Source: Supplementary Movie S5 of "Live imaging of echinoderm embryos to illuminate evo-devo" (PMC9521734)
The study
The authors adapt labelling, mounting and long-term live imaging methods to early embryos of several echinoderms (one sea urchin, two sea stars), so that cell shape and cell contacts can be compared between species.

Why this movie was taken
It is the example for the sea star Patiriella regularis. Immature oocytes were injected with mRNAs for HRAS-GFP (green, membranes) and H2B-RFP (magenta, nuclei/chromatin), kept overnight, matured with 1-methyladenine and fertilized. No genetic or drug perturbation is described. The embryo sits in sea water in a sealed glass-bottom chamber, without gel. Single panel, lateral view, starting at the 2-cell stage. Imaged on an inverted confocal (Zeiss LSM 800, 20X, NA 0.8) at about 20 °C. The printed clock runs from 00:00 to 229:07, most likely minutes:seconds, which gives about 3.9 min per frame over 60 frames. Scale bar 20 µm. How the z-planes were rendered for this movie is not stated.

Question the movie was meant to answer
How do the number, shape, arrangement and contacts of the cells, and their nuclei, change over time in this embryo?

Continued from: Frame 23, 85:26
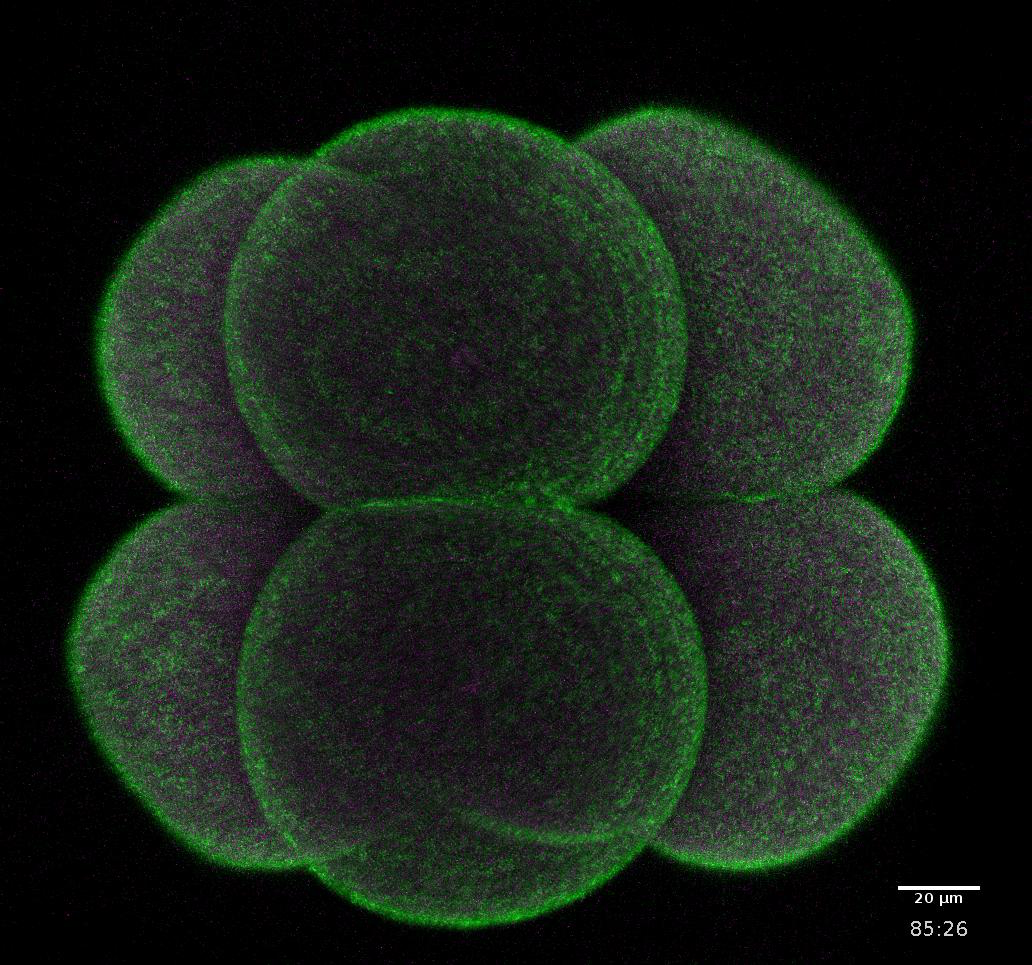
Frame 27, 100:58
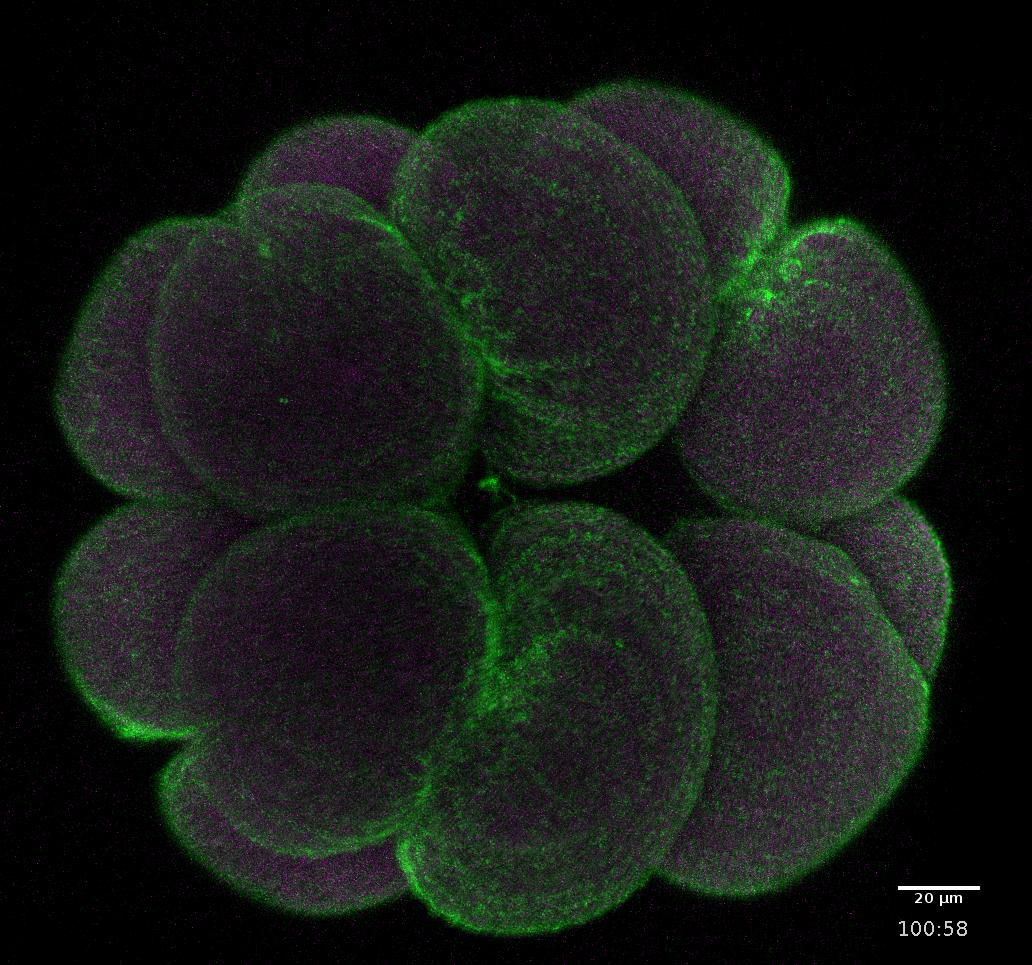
The embryo has entered fourth cleavage, with twelve cells now in view on the way to a probable sixteen. The upper nearer cell and probably the upper cell partly behind it furrow first, by 97:05, while the lower nearer one lengthens. By 100:58 that cell, the upper farther cell and probably others have divided too. Furrows first seen at 27:11, 62:08 and 97:05 put the cell cycle near 35 minutes, with neighbours only about four minutes out of step.

At 89:19 a faint H2B-RFP streak in the upper nearer cell lies roughly parallel to its later furrow. It is probably a metaphase plate, which supports nuclear envelope breakdown near 85:26. The nearer daughters are similar in size, with no micromeres visible, unlike in sea urchins.

HRAS-GFP folds and small rings crowd the new furrows, strengthening their link to cytokinesis. A gap opens where the four nearer daughters meet, as rounding pulls weakly adherent cells apart; openings like this are normal in other sea star embryos at cleavage stages (PMC11112164). The HRAS-GFP fragment inside may be midbody or membrane debris.

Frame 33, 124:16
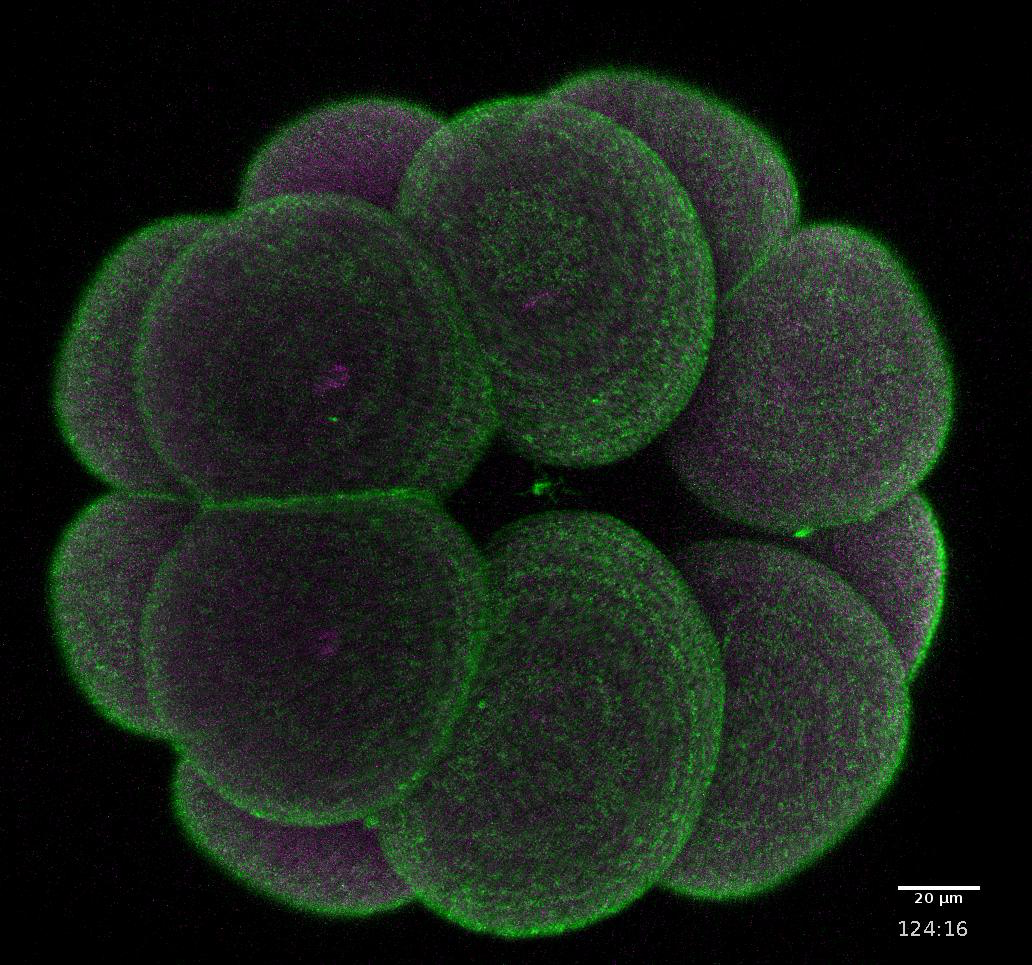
The embryo passes through one full interphase after fourth cleavage and is now entering fifth mitosis, still with twelve cells in view. The HRAS-GFP folds at the new furrows fade mostly within four to eight minutes. H2B-RFP then accumulates in one round nucleus per cell, faint at 104:51 and brightest around 116:30, probably as re-formed nuclei import histone and replicate DNA.

By 120:23 the nuclei of the two upper nearer cells and the right-hand cell lose signal, while the lower left nearer cell keeps its nucleus until after that frame. At 124:16, H2B-RFP is a thin streak in one upper cell and an irregular clump in its neighbour, probably condensed chromosomes near metaphase. This supports the earlier reading of nuclear fading as envelope breakdown. The timing, 35 minutes after the 89:19 plate, keeps the cycle steady, with the upper cells again slightly ahead.

The two left nearer cells now press along a straight, HRAS-GFP-rich boundary, perhaps as mitotic rounding pushes them together. The central gap persists, so cohesion remains incomplete. No new furrow is visible.

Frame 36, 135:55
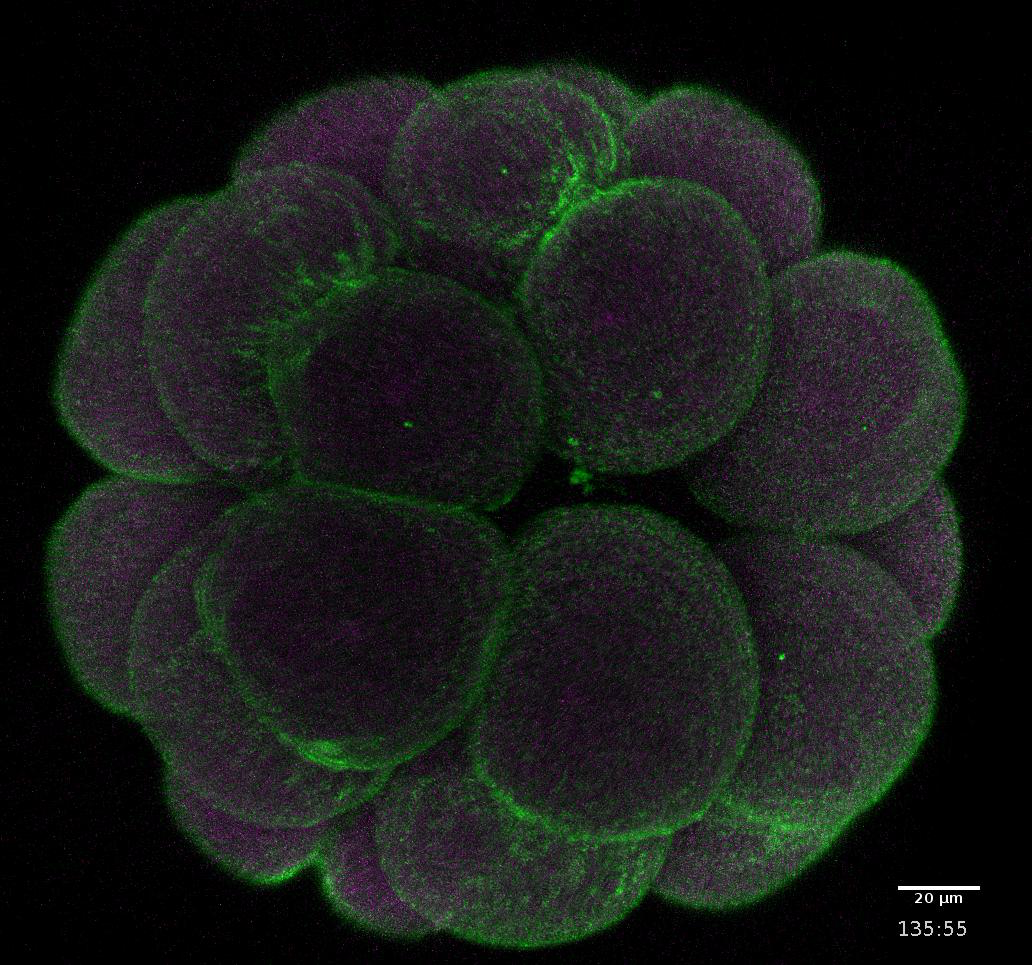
The embryo goes through fifth cleavage, from sixteen cells toward a probable thirty-two, with about nineteen now in view. Faint H2B-RFP clumps persist in the two left nearer cells at 128:09, when no cell has furrowed. The upper left cell then furrows by 132:02 while its upper neighbour lengthens, and by 135:55 all four nearer cells have divided. First furrows again fall 35 minutes after the last, with the upper cells slightly ahead. A lower right farther cell is also pinching, but its upper neighbour shows no clear furrow.

Each nearer cell makes one daughter beside the central gap and another toward the embryo's edge, similar in size. Spindles therefore probably lay along the embryo surface, spreading cells into a sheet, as suits a future hollow epithelium.

HRAS-GFP folds fan from the new furrows, probably as rings gather membrane. The left cells' flat boundary survives between their inner daughters, so contact there outlasts mitotic rounding. Faint H2B-RFP patches in some inner daughters may be re-forming nuclei.

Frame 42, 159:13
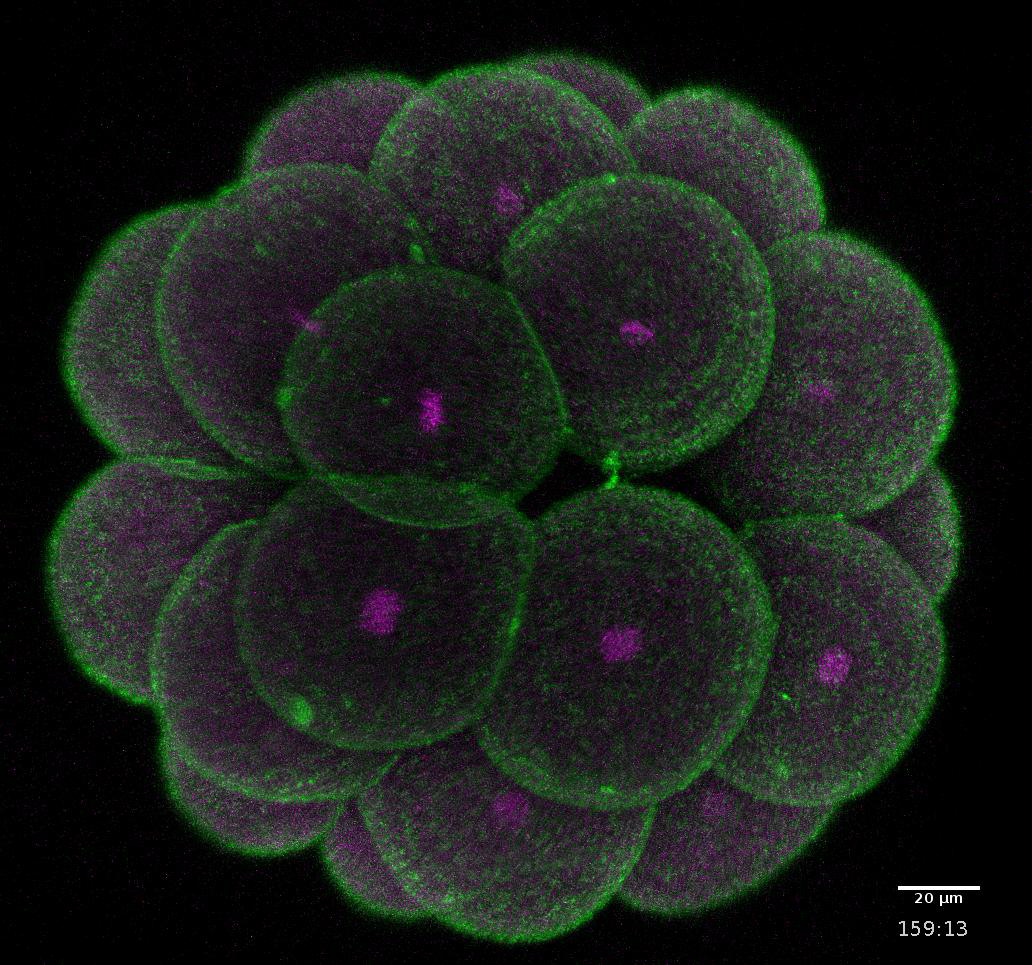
The embryo passes through interphase after fifth cleavage and, at 159:13, is entering sixth mitosis with about nineteen cells still in view. The lower right cell finishes pinching early on, and furrow folds fade mostly within eight minutes. HRAS-GFP patches then persist beside several sister boundaries, probably midbody remnants or leftover furrow membrane.

H2B-RFP marks re-forming nuclei from 139:48, first in cells around the gap, and fills them until about 151–155, consistent with nuclear import. At 159:13, both upper nearer cells carry compact, elongated clumps, probably metaphase chromosomes, while the lower nearer cells keep broad nuclei. Several leftward cells have lost theirs, probably through envelope breakdown. Plate-like chromatin at 89:19, 124:16 and now holds the cycle at 35 minutes, with upper cells leading.

In the last step, the upper left nearer cell rounds and overlaps its lower neighbour, so their flat contact yields, unlike during the previous mitosis. The central gap narrows, and its HRAS-GFP fragment now looks like a strand between two cells. No new furrow appears.

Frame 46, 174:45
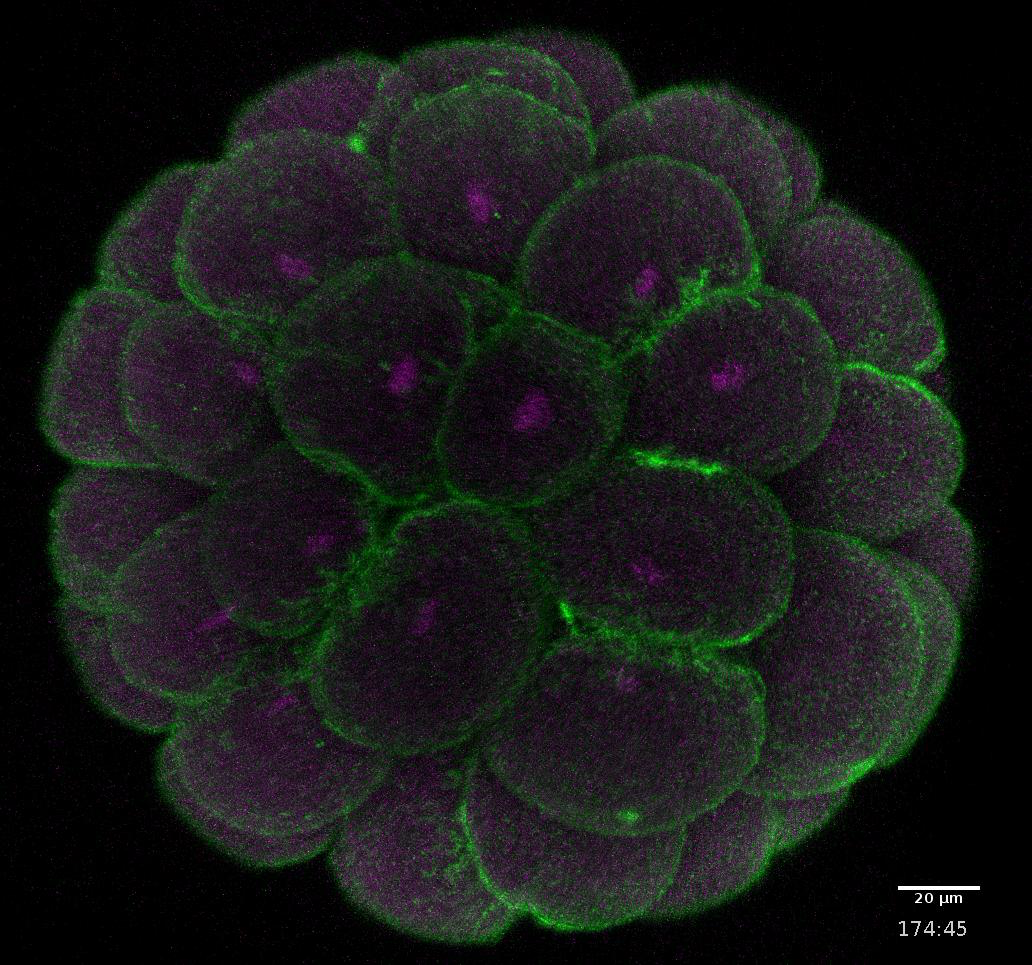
The embryo goes through sixth cleavage, from thirty-two cells toward a probable sixty-four, with roughly thirty now in view. For the first time, anaphase is directly visible. H2B-RFP forms thin plates in the upper nearer cells at 163:06, and each has split into two parted chromatin masses by 166:59. By then an outer cell at the upper left rim is already furrowing, 35 minutes after the first furrow of the previous round. The upper nearer cells have divided by 170:52, while the lower nearer cells follow about four minutes later through the same steps. The chromatin separates along the embryo surface and the furrows cut between the masses, directly supporting spindles that spread cells within a sheet.

H2B-RFP patches broaden in the upper daughters by 174:45, probably as nuclei re-form. HRAS-GFP folds crowd the late furrows, but a bright band also lies between non-sister cells near the former strand, so such folds may mark cell contact as well as cytokinesis.

An inner daughter now covers the central gap, and its neighbours meet it along straighter boundaries. Packing is closer, though crowding could produce this without stronger adhesion.

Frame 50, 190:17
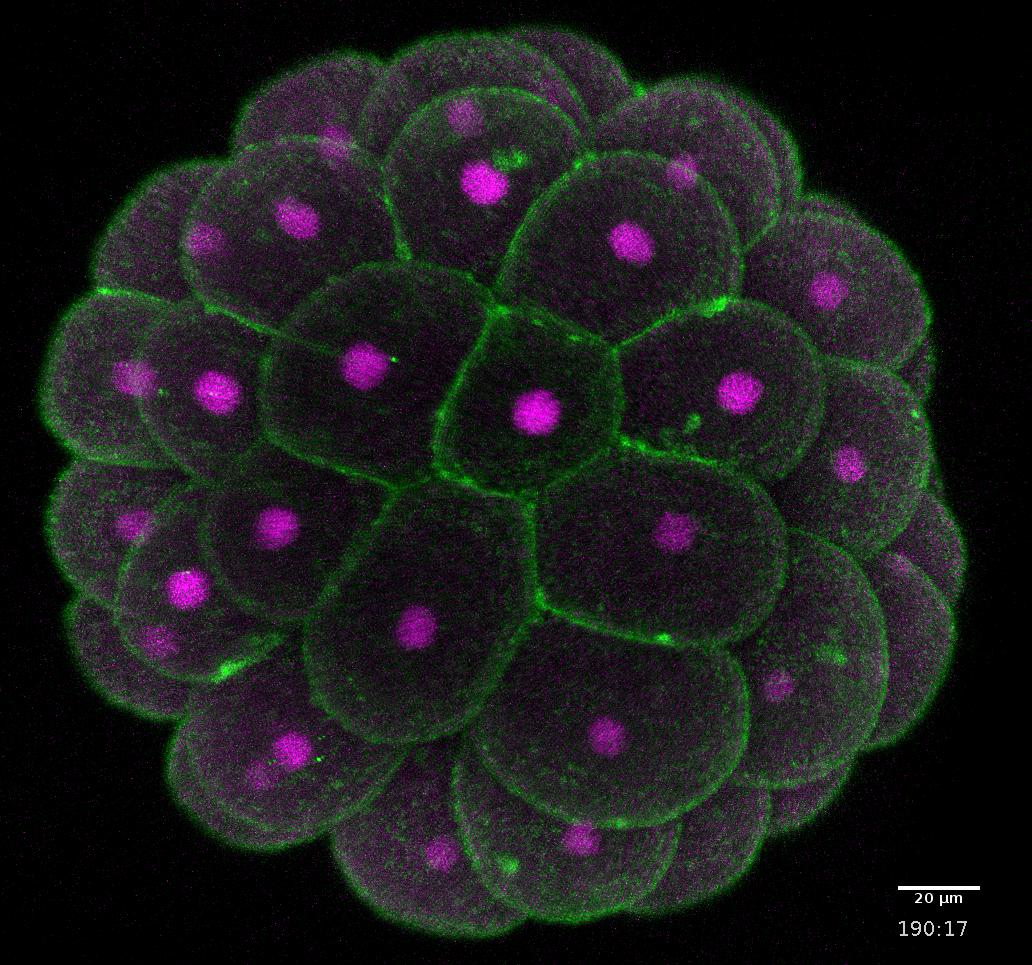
The embryo passes through interphase after sixth cleavage, with about thirty cells in view and no new furrow. Most HRAS-GFP folds disappear within four minutes, probably as the contractile rings disassemble and surplus membrane is smoothed or internalised. H2B-RFP patches then round up into single nuclei, which brighten through 190:17 as expected from histone import and DNA replication. No nucleus has clearly broken down yet.

In the lower nearer sisters, the nuclei move steadily apart, away from their shared boundary and toward their cell centres. Microtubule asters, probably pulled by dynein, would do this. Small HRAS-GFP spots lie beside several nuclei and persist in some; these may be pericentrosomal Golgi or recycling membrane, or midbody remnants lying over them.

The central cell becomes polygonal, and its neighbours meet along straight boundaries and shared corners, with the gap still closed. Relaxed cortices and greater contact make an early epithelial arrangement likely, but domed outer edges show that compaction is incomplete, and stronger adhesion remains unproven.

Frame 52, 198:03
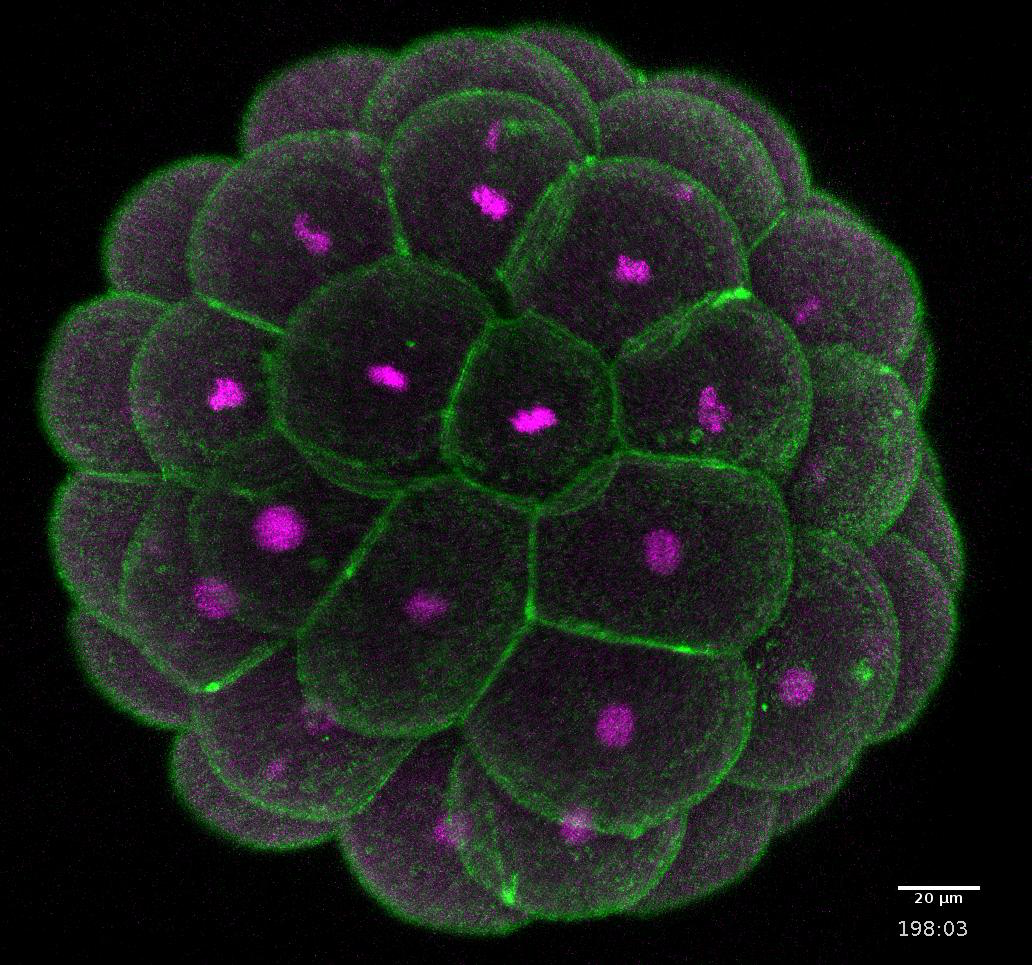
The embryo enters seventh mitosis, with the same roughly thirty cells in view and no furrow yet. At 194:10 nearly all the facing cells still hold round, H2B-RFP-filled nuclei. By 198:03 the central cell and its upper neighbours carry compact bars or ragged clumps instead. Their nuclear envelopes have therefore probably broken down within four minutes, and the chromosomes are congressing: the central bar looks near metaphase, the right-hand clump more like prometaphase. The bars, seen edge-on, suggest spindles lying along the embryo surface again.

The lower cells mostly keep round nuclei, so the upper cells still lead. These compact bars come about 39 minutes after the comparable clumps at 159:13, so this cycle may be slightly longer than the earlier 35-minute ones, by one frame interval.

Contacts follow this phase difference. The mitotic cells round up, broad HRAS-GFP bands show their membranes overlapping obliquely, and a small gap opens at the central cell's upper corner. The lower cells, not yet rounded, keep or gain straight shared boundaries. The closer packing seen at 190:17 is thus partly reversible, probably yielding to mitotic cortical tension.

